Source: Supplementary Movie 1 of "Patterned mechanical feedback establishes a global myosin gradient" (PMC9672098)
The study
The authors use whole-embryo light sheet microscopy, optogenetics and modelling in early Drosophila embryos to ask how deformation of cell edges relates to the amount of myosin II on cell junctions during gastrulation.

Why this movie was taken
It belongs to the basic description of unperturbed embryos around ventral furrow formation, when cells on the ventral surface fold inward. Cell outlines (grey) are segmented in a layer just below the embryo surface, unrolled into a flat map, and individual cell edges are followed over time so their lengths can be measured. Coloured bars are overlaid on the tracked edges; what each colour means is not stated (probably an identity label per edge, not a measured value). Single panel, 20 frames. The fluorescent marker, exact embryo region, image orientation, frame interval and scale are not given for this movie; whole-embryo recordings in the study were generally taken every 30 to 60 s.

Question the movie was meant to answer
How do individual cell edges change in length and orientation over time, if at all, and does this depend on their position or direction?

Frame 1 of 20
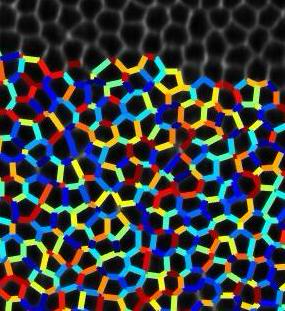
The Drosophila embryo at this stage is a single epithelial sheet formed when membranes partitioned the syncytial blastoderm. Its cells adhere through E-cadherin junctions, which are coupled to an actomyosin cortex. Each cell edge is therefore a shared mechanical element: myosin II pulls to shorten it, while neighbouring cells can stretch or compress it. Around gastrulation, work in many embryos shows that ventral mesoderm cells constrict their apices and fold inward, pulling on the tissue beside them. Lateral germband cells also recruit myosin to edges between anterior and posterior neighbours, shrinking them to drive intercalation. Following single edges can show whether strain differs with position and direction, the input needed to ask whether deformation tunes junctional myosin.

The sheet now looks close to its pre-deformation state. Cells are closely packed polygons, many roughly hexagonal and meeting mostly at three-way vertices, with edges pointing in all directions and no furrow or consistently stretched row. Edge lengths already vary, as expected from irregular packing, so only later change will reveal strain. One band of cells is untracked, possibly because it will leave the imaged layer, though the frame cannot establish that these are mesoderm. The outlines report cell borders, not myosin levels.

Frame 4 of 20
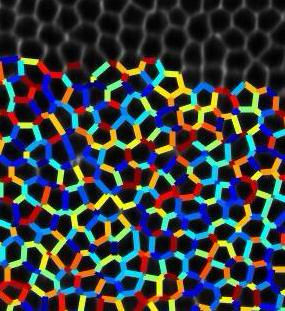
The epithelium drifts as one piece and does not yet deform. Over these three frames every row, from the untracked band to the deepest tracked cells, slides away from the band by about a seventh of a cell diameter, somewhat further on one side. The rows move together to within about one percent of strain. Cell heights, widths and areas therefore stay level, and single edges only flicker around their starting lengths with no bias by direction.

A shared shift loads no junction, so it says little about tension. It could be drift of the embryo or of the unrolled map. It could also be tissue flow: in other embryos the sheet moves away from the ventral side toward the dorsal side before the ventral furrow forms, linked to basal myosin that is richer dorsally (PMC5843464). If the band lies ventral, the direction seen here would match, but the embryo axes are not given.

There is no furrow or constriction, and the untracked cells remain in the imaged layer, so their possible internalisation is still unsupported. No clear edge collapse or neighbour exchange is visible.

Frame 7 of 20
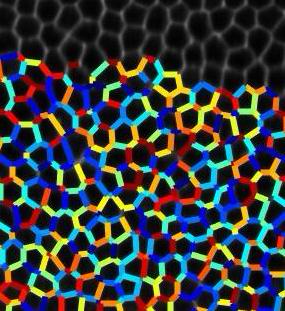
The epithelium holds nearly the same configuration over this interval, so the forces on its junctions appear close to balanced at the resolved scale. Tracked edges keep their lengths and directions to within the flicker between neighbouring frames, no edge clearly collapses, and cells keep their neighbours. The small tilts and offsets of individual edges come and go and show no shared axis.

The shared drift away from the untracked band stops at the border but continues slowly in the middle and deep rows, while the untracked cells edge back the other way. The resulting stretch is only about one percent across the tracked rows, close to measurement error, so it is at most a hint that the two parts of the sheet are beginning to separate.

Balance does not mean the junctions are slack: opposing actomyosin tensions can hold edge lengths steady. Ventral cells may already be recruiting apical myosin without producing strain here, but these outlines cannot show it. For the study's question, this stretch is best treated as a baseline for edge length.

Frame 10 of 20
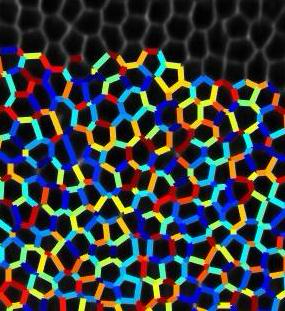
The epithelium now begins a directional deformation: cells nearest the untracked band are drawn toward it and stretched along that direction. The border advances by about a third of a cell diameter, which exceeds the earlier flicker and reverses the earlier drift, while the deepest rows stay almost fixed. Because the sheet remains continuous, this difference becomes strain of about four to five percent. Cells in the untracked band and in the first tracked rows grow taller by a similar amount, and edges aligned with the pull lengthen by only a few percent, with much scatter. No neighbour exchange is clear, so existing cells are changing shape rather than intercalating.

The untracked cells also shift away from the tracked region and keep their width, so they show no constriction in this layer. The pull therefore probably originates at or beyond the band, plausibly from ventral mesoderm contracting outside this view. If so, these edges are loaded passively through adherens junctions, though their own myosin remains unseen. A curvature change could contribute.

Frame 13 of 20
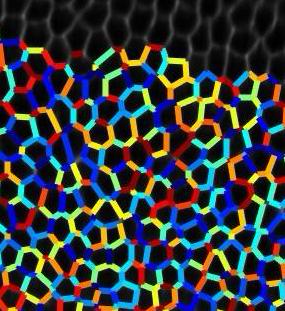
The epithelium is now stretched from both ends. The untracked cells keep moving away from the tracked region by about a third of a cell diameter, and the border follows at roughly half its previous pace. The middle rows move little or slightly the other way, and the deepest rows slide about a quarter of a cell diameter away from the band. The sheet also shears a little, because these deep rows slip sideways along it.

The untracked cells bear the most strain: they are now about a fifth taller than at rest, most strongly on one side. They have not become narrower, so their area in this layer grows. That makes them look like recipients of force and not its source, and the contracting tissue probably lies beyond view. In other embryos, central mesoderm cells constrict while the peripheral mesoderm beside them elongates toward the furrow (PMC4846315), but neither a furrow nor these cells' identity is established here. The opposite slide of the deep rows could be dorsal-ward flow, slow drift, or changing curvature in the unrolled map.

Strain has also entered the tracked cells. The first rows are about 15 percent taller than at the start and the deepest about 4 percent. Pull-aligned edges near the border lengthen by several percent while transverse edges do not. Most cells keep their neighbours, so shape change dominates over intercalation.

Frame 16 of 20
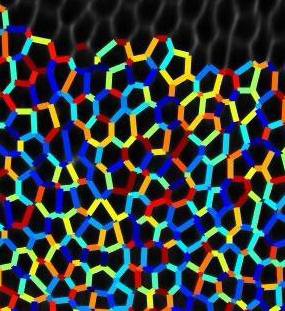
The epithelium keeps stretching toward the source of the pull, by another four percent or so. The border advances steadily again, the middle rows begin to creep the same way, and the deepest rows still slide slightly the opposite way. Cells in the first few rows are now nearly a quarter taller than at the start, middle rows about 15 percent and the deepest close to 10 percent. Each edge takes up only part of this, by lengthening slightly or tilting toward the pull. The untracked cells elongate further, by about a third in total, without losing width, and their long borders lean on one side.

The sideways shear strengthens: cells near the border slide one way along it, and the deepest rows slide the other way. An uneven pull or the start of convergent-extension flow could cause this, as could a slight rotation or curvature change in the unrolled surface.

Most short edges persist, but one in the middle rows, roughly aligned with the pull, shrinks almost to a point. It shortens along the axis in which the tissue stretches, so simple stretching does not explain it; local junction contraction is possible, but no new contact forms yet. Deformation otherwise depends on position and direction, consistent with passive loading; myosin's response remains unseen.

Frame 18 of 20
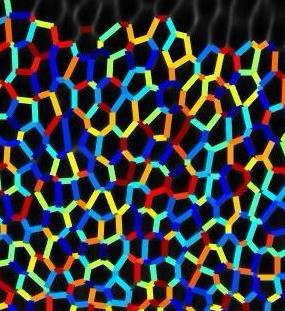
The pull toward the untracked band accelerates and spreads into the sheet, so even the deepest tracked rows now reverse and move with it. The border advances about twice as far in the second half of this interval as in the first. The middle rows already move at more than half the border's pace in the first half, then speed up with it, and in the second half one side runs ahead of the other. The deepest rows follow least, so much of the motion is shared translation, with a remaining gradient that stretches the tissue by about five percent. This suggests junctions are passing load cell to cell across many rows, probably from a furrow contracting out of view, though unrolling or curvature could add to the shared shift.

Individual edges change only modestly, with pull-aligned ones lengthening by several percent on average in the middle rows. Two short edges in those rows, already shrinking, now close to four-way vertices. A four-way vertex is the intermediate of a neighbour exchange, but neither has clearly opened a new contact, so intercalation is not established. The slight sideways shear persists. Untracked cells are carried toward the edge of view, still long-sided, but I cannot see whether they internalise.

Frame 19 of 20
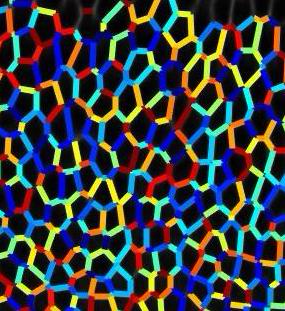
The pull on the epithelium intensifies, and edges near the border now stretch measurably within a single frame. The whole sheet moves toward the untracked band, with even the deepest rows following. One side travels much further than the other: border cells there move about a full cell diameter, against roughly half on the slower side. On both sides, though, the border moves about one and a half times as far as the deepest rows. The stretch is thus about three percent on the slower side and nearer four on the faster one. Pull-aligned edges near the border lengthen by about 4 to 9 percent on average, most on the faster side, and cells become taller. Single edges scatter too widely from frame to frame for larger individual changes to be trusted. Transverse edges there and pull-aligned edges in the deepest rows barely change on average.

Edge strain therefore depends on both direction and position, as expected if load passes through adherens junctions from a contracting furrow out of view. The side-to-side difference could mean uneven invagination, though curvature in the unrolled map could exaggerate it.

The two four-way vertices in the middle rows stay closed. In the deepest rows another near four-way vertex is opening, and a faint membrane spans the gap, as in the second half of a neighbour exchange. Such events are rare, so cells still mainly stretch. The untracked cells have nearly left view, but whether they fold inward, and whether myosin responds, remain unseen.

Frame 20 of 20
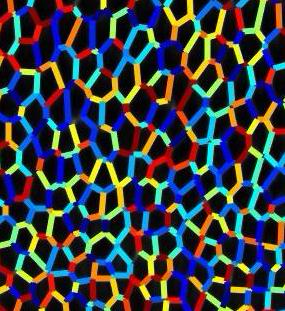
The epithelium keeps moving quickly toward the source of the pull, by about one cell diameter near the top of the field, but now largely as a block. Even the deepest tracked rows cover about four fifths of that distance, and the remaining gradient adds about two percent of stretch. Junctions are probably passing load row to row through the deep tissue, although curvature in the unrolled map could add shared motion. The side-to-side difference is much smaller than in the last interval, which weakens the case for lasting uneven invagination.

Most edges travel with little change in length or direction. A few aligned with the pull lengthen slightly, while similar neighbours do not. The four-way vertices in the middle rows persist without clearly resolving. The vertex that was opening in the deepest rows has opened further, leaving a short new contact about a quarter of a cell long. This is the best candidate for a neighbour exchange, but it is one group of cells, and its opposite contact was barely resolvable beforehand.

The untracked cells and original border have left view, so the region expected to be most strained is no longer sampled. Across the movie, edge strain was clearest in the first and middle rows and along the pull. That fits passive loading, but myosin's response was not shown.

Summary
The embryonic epithelium behaves as a connected sheet in which a pull on one region spreads through junctions into its neighbours. In frames 1 to 7 polygonal cells keep their shapes while the sheet drifts slightly away from the untracked band. From about frame 8 cells beside the band move toward it. By frame 13 the band's cells are about a fifth taller but no narrower, so they look like recipients of force and not its source. The first tracked rows are then already about 15 percent taller. The turnaround moves outward: border rows reverse after frame 7, middle rows after about 13 and the deepest after about 16. From frame 17 to 20 the whole field flows the same way. By frame 18 the tissue has lengthened along the pull by about a quarter to a third near the border, a sixth in the middle and a seventh in the deepest rows; by frame 20 the first rows reach about 40 percent. Ventral furrow constriction out of view is the probable driver. In other embryos the germband stretches this way during mesoderm invagination, with a gradient from the ventral side, and *twist* mutants nearly lose it (PMC11081494). Neither furrow nor myosin is shown here. At 30 to 60 s per frame the movie would span about 10 to 19 minutes, but its interval is not given.

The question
Partly answered. Edges do change, and the change depends on direction and position. Comparing the first and last few frames, edges aligned with the pull lengthen by about 35 to 40 percent in the first and middle rows, some by half or more, but only about 15 percent in the deepest. Oblique edges in the first rows lengthen by roughly a fifth and tilt a few degrees toward the pull. Transverse edges on average stay within several percent of their starting length, and a minority shorten. Frames 1 to 7 are the baseline. Most cells keep their neighbours, but not all edges survive: two short edges in the middle rows close to four-way vertices by frames 17 and 18, and one near four-way vertex in the deepest rows opens a short new contact by frame 20. These are a handful among roughly 250 edges, so intercalation is at most beginning. Embryo axes, scale and plotted lengths are missing, and curvature may distort lengths, so strain rates and any link to myosin remain open.

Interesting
First, tracked cells lengthen along the pull while the sheet keeps its width, so cell area in this layer grows by about a third near the border and 15 percent deeper. Stretch with area growth has been taken as a sign that germband cells are under tension from the mesoderm (PMC11081494). Cells may be flattening, or the slice may have changed level within them. I am confident in the measurement but not its cause; three-dimensional segmentation of cell volume and height would test it.

Second, the untracked cells stretch more than their tracked neighbours (about 22 against 15 percent by frame 13), though not clearly earlier. They may be softer, nearer the force, or peripheral mesoderm, which elongates toward the constricting cells in other embryos (PMC4846315). The identity is a guess. A Snail reporter would identify them, and laser ablation would compare tension.

Third, the deepest rows slide away from the band by about three quarters of a cell diameter before reversing. This resembles the dorsal-ward flow known to precede the furrow (PMC5843464), and the outward-moving turnaround could show the pull progressively overcoming it. Slow drift of the unrolled map plus a growing gradient would look the same, so my confidence is low; whole-embryo flow maps with a fixed reference would separate these.

